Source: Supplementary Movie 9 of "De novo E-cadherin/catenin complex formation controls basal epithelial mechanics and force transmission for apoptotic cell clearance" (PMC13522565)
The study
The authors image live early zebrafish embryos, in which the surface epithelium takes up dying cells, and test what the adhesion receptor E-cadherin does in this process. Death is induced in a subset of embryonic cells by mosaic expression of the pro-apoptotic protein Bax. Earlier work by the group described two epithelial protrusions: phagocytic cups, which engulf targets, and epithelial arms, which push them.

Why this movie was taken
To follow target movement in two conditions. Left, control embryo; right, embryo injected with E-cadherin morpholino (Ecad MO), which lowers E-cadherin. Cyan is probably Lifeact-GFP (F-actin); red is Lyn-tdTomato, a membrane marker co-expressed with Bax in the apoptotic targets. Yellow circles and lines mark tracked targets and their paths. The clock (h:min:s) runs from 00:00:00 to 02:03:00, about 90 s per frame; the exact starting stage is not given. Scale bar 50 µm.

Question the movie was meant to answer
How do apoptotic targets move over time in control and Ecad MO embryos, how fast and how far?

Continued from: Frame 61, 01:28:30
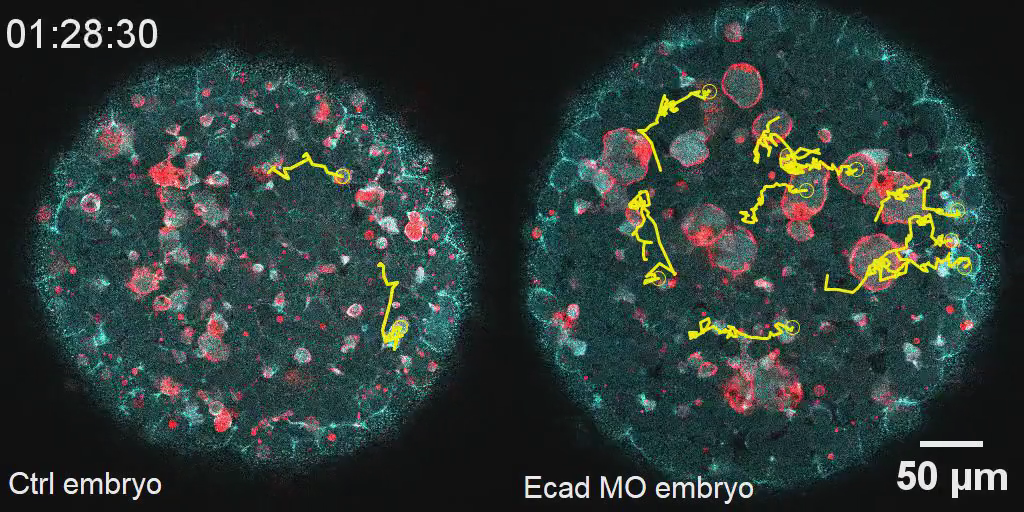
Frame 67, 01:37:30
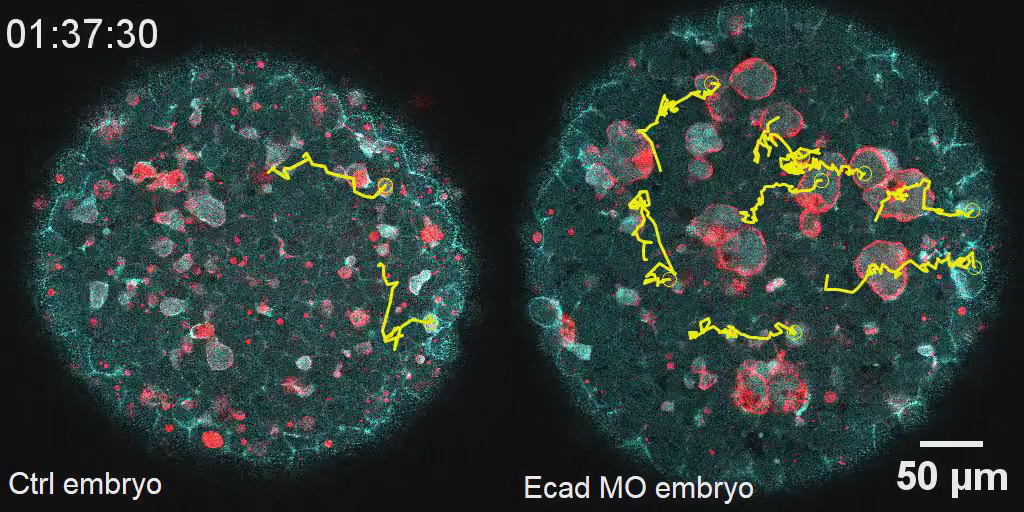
Control targets still travel independently of their neighbours, while Ecad MO targets mostly shift with theirs. One control target follows a bent path toward the edge: small steps and a near-stall at 1:33:00, then about 11, 6 and 13 µm per 90 s, the last at about 8 µm/min. The target near the edge that had returned inward now moves outward about 23 µm by 1:31:30, then stays beside the F-actin-rich rim. It may have reached an epithelial cell that holds it, but no cup closes around it and no arm can be traced.

Several pale, F-actin-containing control bodies become larger or rounder in section by 1:31:30, through relaxation of squeezing or by entering focus.

Tracked Ecad MO targets shift about 5-15 µm, much like the large cells, so shared drift probably dominates. One track ends after 1:31:30, which does not show uptake. A large cell that was round gains a bulging lobe from 1:34:30: a bleb, local squeezing or an overlapping body could explain it.

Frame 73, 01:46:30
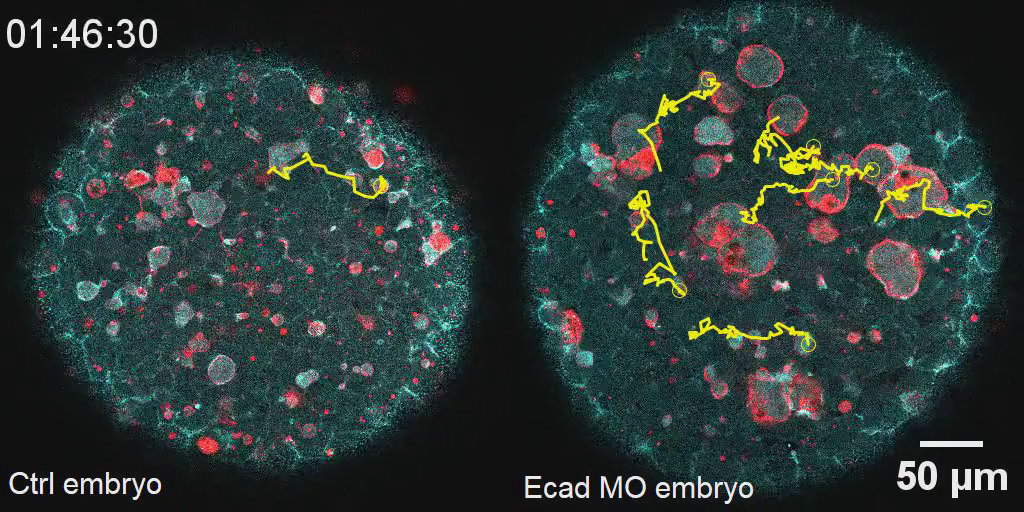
Tracked targets in the control are now mostly held in place, while untracked neighbours are still displaced. One tracked target hovers within about 7 µm; the other stays at the F-actin-rich rim until its track ends after 1:40:30, which does not show uptake. An F-actin-rich target slides roughly 30 µm along the edge by 1:42:00 (about 4-7 µm/min), stretches into a column and settles against a Lyn-tdTomato clump. Something is probably pushing it there, an epithelial arm or a deep cell, but neither can be traced. A teardrop-shaped pale body rounds up by 1:46:30, again consistent with an eased load.

In the Ecad MO embryo, one target beside the surface epithelium veers off its path by 1:40:30 in a 13 µm step (8 µm/min), some 20 µm in all, before its track ends after 1:45:00. It started near the centre and has come about 130 µm, the longest end-to-end path of either embryo, part of it carried by shared drift. Its last turn crosses the drift, so a local force acts there, but no arm is traceable and the end of the track does not show uptake. The other tracked targets shift up to about 15 µm and several large cells about 10 µm, so drift still accounts for much of this. F-actin brightens between two large cells by 1:45:00; it could be an inserting protrusion or their own contact cortex, and neither cell is carried off.

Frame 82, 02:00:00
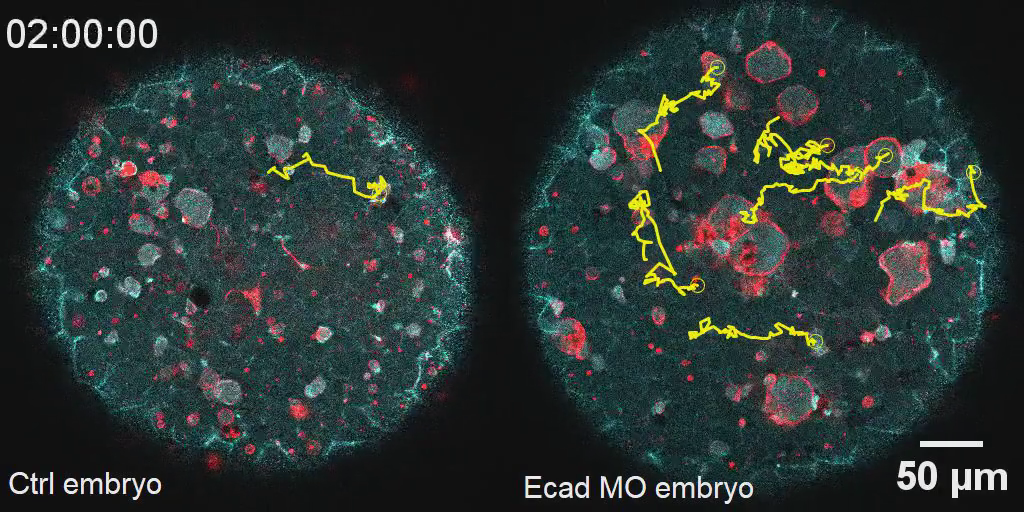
With E-cadherin lowered, targets can still be carried along the surface layer: one moves about 17 µm beside the F-actin-rich rim by 1:49:30 (roughly 6 µm/min), slows, and stalls by 1:55:30 after some 30 µm. This exceeds the other tracked shifts of about 5-15 µm, much of which large cells share as drift, so a local push or pull is likely, although no arm can be traced.

A large Ecad MO cell hollows on its sides and extends a lower lobe while barely travelling, as if squeezed by deep cells or an epithelial protrusion. F-actin persists at the boundary of the lower pair as one partner dwindles; that cell may have fragmented or left focus, and no cup closes around it.

The tracked control target only hovers. Nearby, a Lyn-tdTomato body draws out into a thin strand by 1:55:30, so deforming forces remain active. Two bright control targets near the rim shrink or disappear, through focus loss or clearance; engulfment is not visible.

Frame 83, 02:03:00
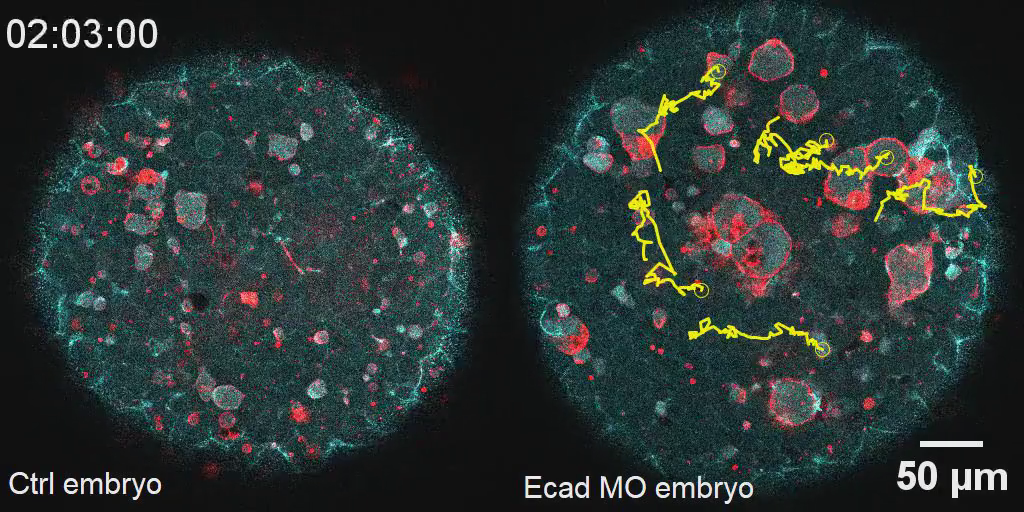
With E-cadherin lowered, forces still deform cells but carry them little. The hollowed large cell lengthens, its upper corner drawn toward a small Lyn-tdTomato body and its lower lobe extending, as if pulled or squeezed from outside. Near the edge, an F-actin-rich strand lengthens along a Lyn-tdTomato clump; it could be an epithelial arm, part of a cup or a cell border, but the clump is neither enclosed nor moved. One small target shifts about 9 µm, the other tracked ones about 6 µm or less.

In the control, a triangular body becomes compact, as if a load eased, while thin strands persist. The last control track and one Ecad MO track end, which does not show uptake.

Overall, the fastest single steps are alike (16 µm/min control, 19 µm/min Ecad MO), but control targets make fast steps far more often and get further in the same time. Mean path speeds are 3.7-5.2 µm/min for the six control tracks and 2.3-3.2 µm/min for the seven small Ecad MO ones, without overlap; in 7.5 min a control target is typically displaced 11-25 µm, an Ecad MO target 7-11 µm. Long Ecad MO paths (up to 130 µm) were built up over more than 1.5 h and include about 40-50 µm of shared drift. Within this pair of embryos, transport is slower with E-cadherin lowered, although target choice and embryo variation could contribute.

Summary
The surface epithelium encloses Bax-expressing dying cells, and forces acting below it deform and displace them. Known epithelial cups and arms may supply these forces, but so may deep-cell movement and squeezing. In both embryos small targets moved stop-and-go, but fast steps (8 µm or more per 90 s) made up roughly a quarter of control steps and about a tenth of small-target steps in the Ecad MO embryo. The control showed a 45 µm run by 28:30 and steps of 24-25 µm by 1:06:00 and 1:10:30 (16 µm/min). The Ecad MO embryo showed early bursts (by 10:30) and one run of about 50 µm by 1:12:00, peaking at 19 µm/min. Its large rounded cells made no such jumps, but crept about 50 µm in the same direction as most tracked targets by 1:28:30; the unlabelled tissue shifted the same way, about 40-50 µm over the whole movie, against under about 10 µm in the control. F-actin-rich branches formed and withdrew within minutes (the control's clearest at 45:00-48:00, largely gone by 55:30), but none visibly carried a target. One F-actin crescent in the control closed around a target by about 1:15:00 and faded after 1:27:00, a possible but unproven engulfment. Control targets were repeatedly stretched, then rounded up. The area of bright Lyn-tdTomato in section had roughly halved in the control by 2:03:00 and doubled in the Ecad MO embryo; clearance, dispersal, or cells entering or leaving focus could all contribute.

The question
Yes for these two embryos, not for E-cadherin in general. Targets move in both, and peak speeds are alike (16 µm/min control, 19 µm/min Ecad MO), so lowered E-cadherin does not abolish fast movement. Typical movement differs. Mean path speed is 3.7-5.2 µm/min for six control tracks, 2.3-3.2 for seven small Ecad MO targets and about 2 for two large ones. Over 7.5 min a control target is typically displaced 11-25 µm and a small Ecad MO target 7-11 µm, or 6-9 µm once shared drift is removed; the ranges do not overlap. End-to-end distances mislead because the tracks differ in length: control targets reach 45-90 µm in 32-56 min, whereas small Ecad MO targets reach about 40-130 µm in 92-123 min, including the drift. Control paths also point in different directions. So targets move more slowly, and less far in a given time, with E-cadherin lowered, as expected if E-cadherin helps transport. One embryo per condition, chosen targets and different target sizes leave the cause open, and no arm can be assigned to a movement.

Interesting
1. Control targets are stretched, then round up (19:30-22:30; 1:22:30-1:27:00). Intermittent squeezing by deep cells, or epithelial pushing or pulling, could load them and then let go. Shape recovery is clear; the source of force is uncertain. Label deep cells and epithelium separately, image in 3D, and block actin in each.

2. Ecad MO targets include large rounded cells throughout (32-41 µm at the start), whereas control targets are mostly smaller. In another movie of this study, an embryo injected with DECMA, an antibody against E-cadherin, starts with rounded, separated deep cells, so weaker adhesion may cause the rounding; but its control also ends with large rounded targets, so Bax dose or death timing could explain size. Match Bax dose, rescue E-cadherin, and measure target size in many embryos.

3. In the control, an F-actin crescent around a Lyn-tdTomato body is open at 1:12:00, closes into a ring about 18-20 µm across by about 1:15:00, is still closed at 1:24:00 and opens or fades from 1:27:00. It could be a cup sealing into a phagosome or the target's own cortex; closure in section is clear, engulfment is a guess. Z-stacks with the epithelium alone expressing Lifeact, plus a pH-sensitive target label, would tell them apart.

